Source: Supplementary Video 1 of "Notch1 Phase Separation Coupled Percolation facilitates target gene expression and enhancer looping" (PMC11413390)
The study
The authors examine how the Notch1 intracellular domain (N1ICD) behaves in living human cells and how this relates to transcription. They built OptoNotch, a light-controlled two-part construct: N1ICD is tethered at the plasma membrane, and blue light is meant to reassemble a split TEV protease that cuts the tether.

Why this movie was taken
It is part of the basic test of the tool. Live HEK293 cells were imaged by spinning disc confocal microscopy under blue light. Green is mEmerald fused to N1ICD, so it marks both tethered and cut protein. Blue, seen in the last frame but not the first, is presumably the Hoechst nuclear stain described in the methods. Single panel. The printed clock runs from 0:00 to 36:00, apparently min:s, although the supplement says 25 minutes; frame spacing is not stated. Scale bar 10 µm.

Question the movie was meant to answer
Where in the cell is the green-tagged protein, and does its distribution change during light exposure?

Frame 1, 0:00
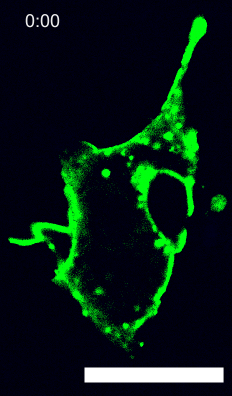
The system is a living HEK293 cell holding the Notch1 intracellular domain (N1ICD) at its plasma membrane. In normal Notch signalling, ligand binding leads to ADAM and then γ-secretase cleavage. The freed N1ICD enters the nucleus through its nuclear localisation signals and joins CSL/RBPJ and Mastermind to activate target genes. OptoNotch replaces ligand and γ-secretase with blue light, which should reassemble a split TEV protease that cuts the tether. The experiment asks whether N1ICD then leaves the membrane and where it goes. Because mEmerald stays on N1ICD before and after cutting, only relocation can report release.

At the start the cell is in the tethered state: N1ICD-mEmerald lines the cell edge and its thin protrusions, while the broad interior, which probably includes the unstained nucleus, is nearly empty. That argues against heavy leaky cleavage, but not against a small free pool, because the display sends weak signal to black. Bright puncta and a larger cluster inside the edge are probably construct in secretory or endocytic compartments, though overexpression aggregates are possible. The membrane also curves around a dark pocket a few micrometres across. Its rim is bright and has a gap on the outer side, so it is more likely enclosed extracellular space or a large vacuole than the nucleus.

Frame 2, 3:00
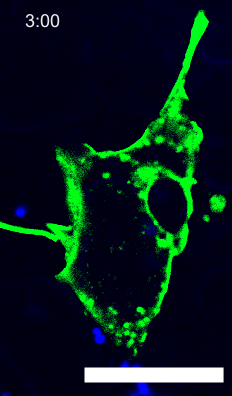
Most N1ICD still appears tethered after three minutes: N1ICD-mEmerald remains strong along the cell edge and protrusions, and the broad interior has gained only a few faint specks, with no diffuse nuclear signal. Light-induced pairing of such modules usually takes seconds, but split TEV must then refold and cut, and TEV is a slow enzyme (about 0.001 to 0.09 cuts per second for variants in PMC7137792), so a lag is plausible. Some cleavage below detection can't be excluded.

The membrane itself is active. One side protrusion has straightened and now reaches farther from the cell, probably through actin-driven remodelling. The adjoining edge is broader, which could be sloping or ruffled membrane rather than freed N1ICD. More puncta crowd the narrow lower end, perhaps endocytic or secretory carriers, though a small focus shift could also reveal them.

The pocket's rim now looks closed, so the earlier gap no longer supports an opening to the outside; a vacuole or enclosed space remains possible. The presumed Hoechst signal is strongest in extracellular spots, probably debris or dye aggregates, but it has also begun to trace a very faint rim around the nuclei of this cell and its neighbours. This cell's nucleus therefore fills most of the empty interior, and dye is probably reaching DNA at its periphery first.

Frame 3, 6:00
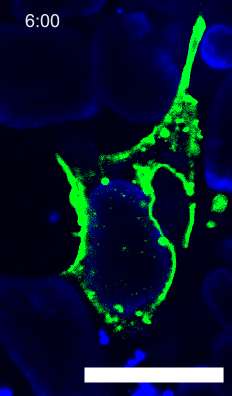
The cell's N1ICD-bearing membrane has become thinner and less extensive at six minutes, but N1ICD has not moved visibly into the nucleus. The area carrying clear N1ICD-mEmerald has fallen by about 30% since 3:00, the side edge is narrower, the lower end sits almost 2 µm further in, and the long side protrusion is gone from this plane. Nearby extracellular debris kept its brightness, so general bleaching is a poor explanation; the cell has probably drawn in its margins or now sits at a different height in the focal plane. Release could contribute, but nothing here separates it from those changes.

The presumed Hoechst stain now outlines the nucleus more clearly, with only a thin layer of cytoplasm along its sides. A few specks of N1ICD-mEmerald over it are sharper than before, perhaps for the same focal reason, and there is no diffuse rise. Hoechst is brightest near the nuclear periphery, as expected if it is still entering and binding DNA from outside inward. Neighbouring nuclei stain too, in cells without detectable mEmerald, which are probably untransfected. A small, faint Hoechst-positive body is also visible in the upper cytoplasm.

The upper edge has lost its link to the shoulder beyond the nucleus and is patchier there. The pocket's rim has separated on its lower outer side, so, contrary to the last note, an extracellular space partly wrapped by the cell is again the likelier reading.

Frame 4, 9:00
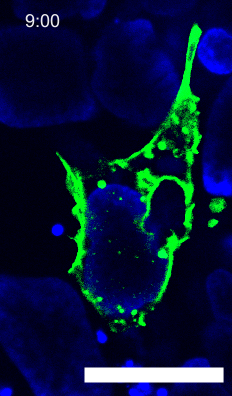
N1ICD is still mostly tethered at nine minutes. The middle of the upper edge, broad and patchy at six minutes, is again a thin, crisp line of N1ICD-mEmerald, so that patchiness was more likely membrane movement or focus than release. The gap between this line and the shoulder beyond the nucleus has not closed; only stippled signal crosses it, probably membrane sloping out of the plane. The nucleus, slightly better outlined by the presumed Hoechst, holds scattered specks and no visible diffuse N1ICD. About half of these specks keep their places relative to the nucleus since 6:00, so some are probably held in it or on its surface. Cutting is probably still too slow or too limited to detect, although freed protein thinly spread through the cell would also be hard to see.

The clearest change is in membrane shape. The pocket's outer wall has become nearly continuous and joins the cell's side edge, while its inner wall has faded low down beside the nucleus, where Hoechst now extends past it. The membrane there probably slopes over the nucleus or has left the focal plane. Because gaps close and reappear elsewhere, they no longer favour an extracellular space over a vacuole.

A small ring in the upper cytoplasm suggests N1ICD on a vesicle's limiting membrane, perhaps an endosome, as expected for tethered protein.

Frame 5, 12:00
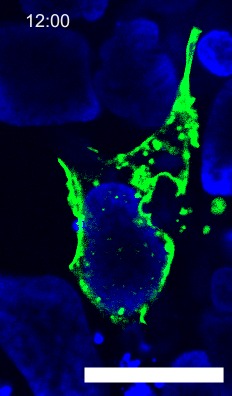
The cell has opened its side pocket while N1ICD still appears mostly tethered. The outer wall of the pocket has gone from this plane, leaving a blunt stump above and a few N1ICD-mEmerald-bearing fragments outside the cell. The inner wall now runs unbroken past the nucleus into the lower side edge. The wall was probably a thin arm of cytoplasm that retracted or broke and shed membrane pieces, although an arm that moved out of focus could look similar. This favours an extracellular space partly wrapped by the cell, correcting the last note's neutral view, though a large vacuole that burst through the surface isn't excluded.

The nucleus is indented where the inner wall presses close to it. It still holds only scattered specks and no clear diffuse N1ICD, so the wall's lost signal can't be read as release into the nucleus. The cluster beside the nucleus persists and looks more compact, consistent with construct held in Golgi or recycling endosomes, or in aggregates.

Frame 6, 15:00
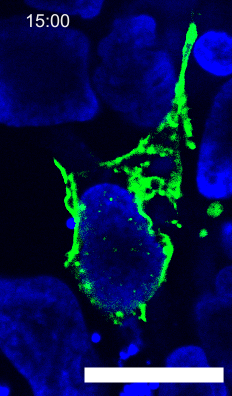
The cell keeps remodelling its surface around the pocket, and N1ICD still appears mostly tethered. A new band of N1ICD-mEmerald-bearing membrane now lies below the pocket's arched roof, enclosing two dark spaces less than a micrometre across. Membrane folds have probably closed over some fluid, as in macropinocytosis, although vacuoles coming into focus would look similar. The cluster beside the nucleus is now continuous with this band, so part of it may be folded surface membrane rather than only the Golgi, endosomes or aggregates suggested earlier.

At the base of the long protrusion, the broad sheet has narrowed and a strip hangs away from the cell, ending in a bead that looks detached. This suggests retraction and perhaps shedding. The inner wall has straightened and the nucleus's indentation is shallower, so the pocket is probably pressing on it less.

The nucleus still holds only scattered specks. Fewer separate puncta in the upper cytoplasm, without a diffuse nuclear gain, suggest merging or movement out of plane rather than release.

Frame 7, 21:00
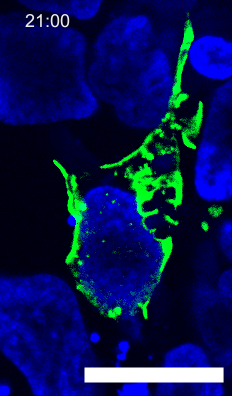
N1ICD still appears mostly tethered after 21 minutes: N1ICD-mEmerald follows the cell edge, folds and protrusion, and the nucleus shows no visible diffuse gain. A brief lag in TEV cutting is becoming a less satisfying explanation; this cell may carry too little of one TEV half or reassemble it poorly. Slow cutting remains possible, the saturated membrane signal could hide a modest loss, and the display would hide a dim nuclear pool.

The specks over the nucleus are no more numerous than at 15:00, but most of them occupy the same places relative to it after six minutes. Free vesicles would be expected to scatter in that time, so many of these specks are probably held inside the nucleus or attached to its surface. They need not be newly released N1ICD.

The cell surface is still remodelling. The strip beside the protrusion's base has become a curved, fan-like sheet with bright edges, more like an actin-driven ruffle turning through the focal plane than the retracting, shedding strip suggested last time. Its link to the cell is faint here.

In the pocket, finger-like folds now project from the inner wall, and the small dark spaces have given way to larger, irregular ones that seem partly continuous with the pocket. This weakens the idea that they were sealed macropinosomes; they were probably gaps between mobile folds.

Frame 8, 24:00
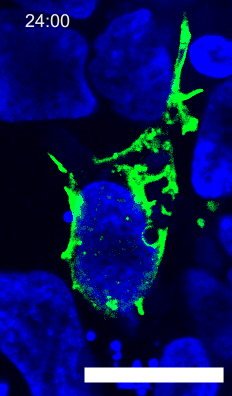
The cell is folding its surface into the pocket again, while N1ICD still appears mostly tethered. Low on the pocket's inner wall, a smooth, round compartment about a micrometre across now dents the nucleus, with a thin N1ICD-mEmerald rim around a dark lumen. The rim looks nearly closed but meets the side edge. It is probably a membrane cup rounding up into a macropinosome-like vacuole, though it could still be open above or below this plane. Higher up, the fingers have shortened and the irregular band has become a clean arch, supporting mobile folds there.

The fan-like sheet has been replaced by a spike and a broad lobe that appear joined to the protrusion's base, which favours a ruffle over shed membrane.

The upper edge is somewhat dimmer and its border more ragged, without becoming thinner, and it no longer joins the protrusion's base in this plane. The nucleus shows no matching diffuse gain, so membrane tilt or focus is likelier than N1ICD loss. The haze at the nuclear margins hugs bright membrane and is more likely membrane sloping over the nucleus than N1ICD entering it.

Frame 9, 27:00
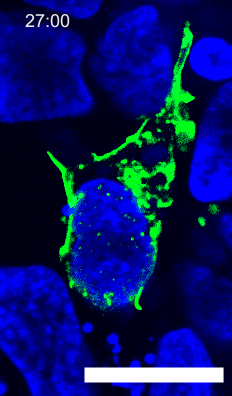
N1ICD is still mainly at the membrane, but the foci over the nucleus show their clearest change so far. About eight are now bright, compared with two to five from 3:00 to 24:00, still without a visible diffuse rise. About half of the foci present at 24:00 recur in the same places on the nucleus, so the change includes brightening or addition around a persistent set. They could be freed N1ICD collecting in nuclear foci, so a missing diffuse signal is weaker evidence against release than earlier notes implied. However, vesicles above or below the nucleus, or a slight focus shift, could produce the same specks, and the nuclear Hoechst pattern has also changed. Whether they persist and increase will matter.

The round compartment denting the nucleus has gone and the nuclear border there has rounded out again. It probably reopened, collapsed or left this plane; no rim remains to show it being carried inward as a macropinosome. Membrane folds have thickened and partly filled the pocket.

The upper edge is again a crisp line with a new spike, so its earlier dimming was more likely membrane movement or focus than N1ICD loss.

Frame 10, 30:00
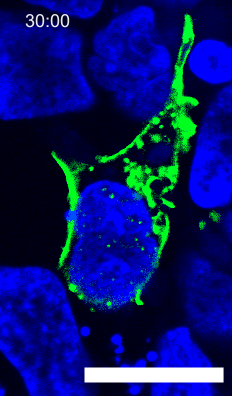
N1ICD remains mainly tethered at the membrane, and the brighter foci over the nucleus persist. The pair near the top of the nucleus and another pair toward its pocket side keep roughly the same arrangement, shifting slightly along with the nucleus and its Hoechst pattern. Together with the similar persistence of specks in earlier intervals, this makes freely moving vesicles less likely, so a fraction of the foci is probably held in the nucleus or attached to its surface; one optical plane can't separate these. They haven't increased further, with about seven bright foci now against eight at 27:00, some others have faded, and there is no visible diffuse rise, so they don't yet show light-driven release. Fainter specks were present from 3:00 onward and could be a pre-existing pool.

The surface keeps folding. Beside the nucleus, separate membrane clumps have become a narrow loop around a dark lumen, probably a fold or incomplete cup. The upper edge's spike has gone, and N1ICD-bearing membrane now runs more continuously to the protrusion's base, consistent with a transient ruffle seen edge-on.

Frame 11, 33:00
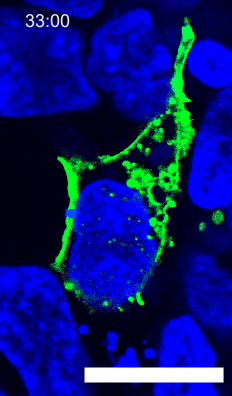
The cell has turned its loose pocket folds into a chain of rounded compartments, while N1ICD still appears mostly tethered. Beside the nucleus, the narrow loop and open fingers have given way to at least three N1ICD-mEmerald-rimmed rings with dark lumens. Folds have probably closed around extracellular fluid, as in macropinocytosis, and tethered protein would mark such vacuoles. This partly revives the macropinosome idea, although cups still open above or below this plane would look the same.

The nucleus shows no visible diffuse gain after 33 minutes, and its foci largely persist. One near the top remains distinct although its partner has faded. The pocket-side pair is still there, as are foci lower on that side and near the nucleus's middle; over half of the foci keep their places since 30:00. Several of these lie along a darker Hoechst band across the mid-nucleus, between shallow notches in its border, where fainter N1ICD-mEmerald also runs. That band could be a groove in the nucleus, so some foci may sit in a fold of the envelope or in cytoplasm over it rather than inside the nucleus. Stable attachment to the nucleus is therefore better supported than a place inside it.

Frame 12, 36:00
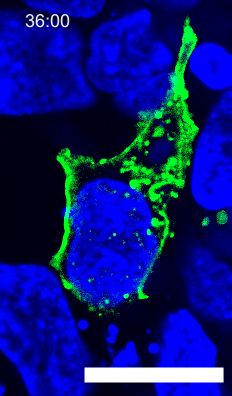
The cell's folds have opened again, and N1ICD remains mainly at the membrane at the end of the recording. Beside the nucleus, the chain of N1ICD-mEmerald-rimmed rings has become a hook-shaped cup and a curved strip of membrane, both open toward the outside. Most were therefore probably unsealed cups, correcting my partial return to macropinosomes.

The foci over the nucleus persist and some have brightened: about nine are now bright, against six at 33:00. The round one near the middle matches a focus already there at 33:00 and is about twice as strong. Small N1ICD condensates are possible, since N1ICD forms nuclear puncta with RBPJ and MAML1 in other cultured cells (PMC13674738). The mid-nuclear Hoechst band is narrower and shallower, but the nucleus keeps its waist there and several foci still line it, so a groove or material attached to the nuclear surface is not ruled out. The upper edge now has a hazy fringe extending over a neighbour's nucleus, probably a thin sheet of this cell overlapping it, so overlap with Hoechst doesn't prove that N1ICD is nuclear.

No visible diffuse nuclear rise develops over 36 minutes, but a dim pool would fall below the display's black level and a modest membrane loss would be hidden by saturation. A large transfer from membrane to nucleus looks unlikely here; limited release into foci remains possible.

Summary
In OptoNotch, N1ICD-mEmerald is held at the plasma membrane, and blue light should reassemble split TEV protease to cut it free. The tag stays on N1ICD, so release would appear as relocation, normally into the nucleus.

At 0:00 this HEK293 cell carried N1ICD along its edge, protrusions and puncta, with an almost empty interior. The presumed Hoechst stain traced the nucleus faintly at 3:00 and clearly from 6:00, filling in over time as dye probably bound DNA. Between 3:00 and 6:00 the area with clear N1ICD signal fell by about 30% as the cell's margins thinned or left the plane; it changed much less afterward. Specks over the nucleus appeared from 3:00. Two to five were bright up to 24:00, eight at 27:00, six or seven at 30:00 to 33:00 and nine at 36:00. From 6:00 onward, a third or more of the foci kept their places relative to the nucleus from frame to frame, well above chance. No visible diffuse nuclear signal developed, and much of the membrane stayed saturated.

Meanwhile the surface remodelled, probably through actin. A side pocket lost its outer wall by 12:00, then filled with folds and cups that repeatedly opened and rounded up (15:00 to 36:00). The protrusion's base formed ruffle-like sheets from 21:00.

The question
The movie answers this partly. N1ICD-mEmerald is mainly at the plasma membrane, its folds and cytoplasmic puncta throughout (0:00 to 36:00). Its distribution changes modestly: foci over the nucleus become brighter and more numerous, most clearly at 27:00 and 36:00, which fits limited release into nuclear foci. There is no visible bulk move from membrane to nucleus. The images cannot exclude a smaller one: weak signal is shown as black, saturated membrane could hide a modest loss, and the tag cannot distinguish cut from tethered protein. The first frames are also hazier, so sharper focus may exaggerate the early gain in specks. One optical plane cannot separate foci inside the nucleus from material attached above or below it. With one cell and no dark control, an effect of light isn't established.

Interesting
First, foci move with the nucleus without a visible diffuse pool. This argues against free vesicles and favours something held in or on the nucleus. N1ICD forms nuclear puncta with RBPJ and MAML1 in other cultured cells (PMC13674738), and a cell in the study's condensate-bleaching movie has far more and brighter foci, so condensates are plausible. Several foci lie along a mid-nuclear band that could be a groove, so my confidence that they lie inside the nucleus is moderate. Z-stacks with a nuclear envelope marker, dark and uncleavable controls, and photobleaching or RBPJ and Mastermind co-imaging would test this.

Second, the pocket's membrane lies against the nucleus, which is indented at 12:00 and 24:00 and rounds out as the folds change (27:00). Surface folding may therefore deform the nucleus. I am fairly confident of the association, but not of cause. Fluid-phase dextran would separate open cups from vacuoles, and actin or myosin inhibition would test the force.

Third, a faint Hoechst-positive body just under 2 µm long sits in the upper cytoplasm among N1ICD puncta, visible from 6:00 to 36:00 and brightening as the dye enters. It could be a micronucleus, engulfed DNA or part of an underlying neighbour; confidence is low. Z-stacks with lamin and histone markers would distinguish these.

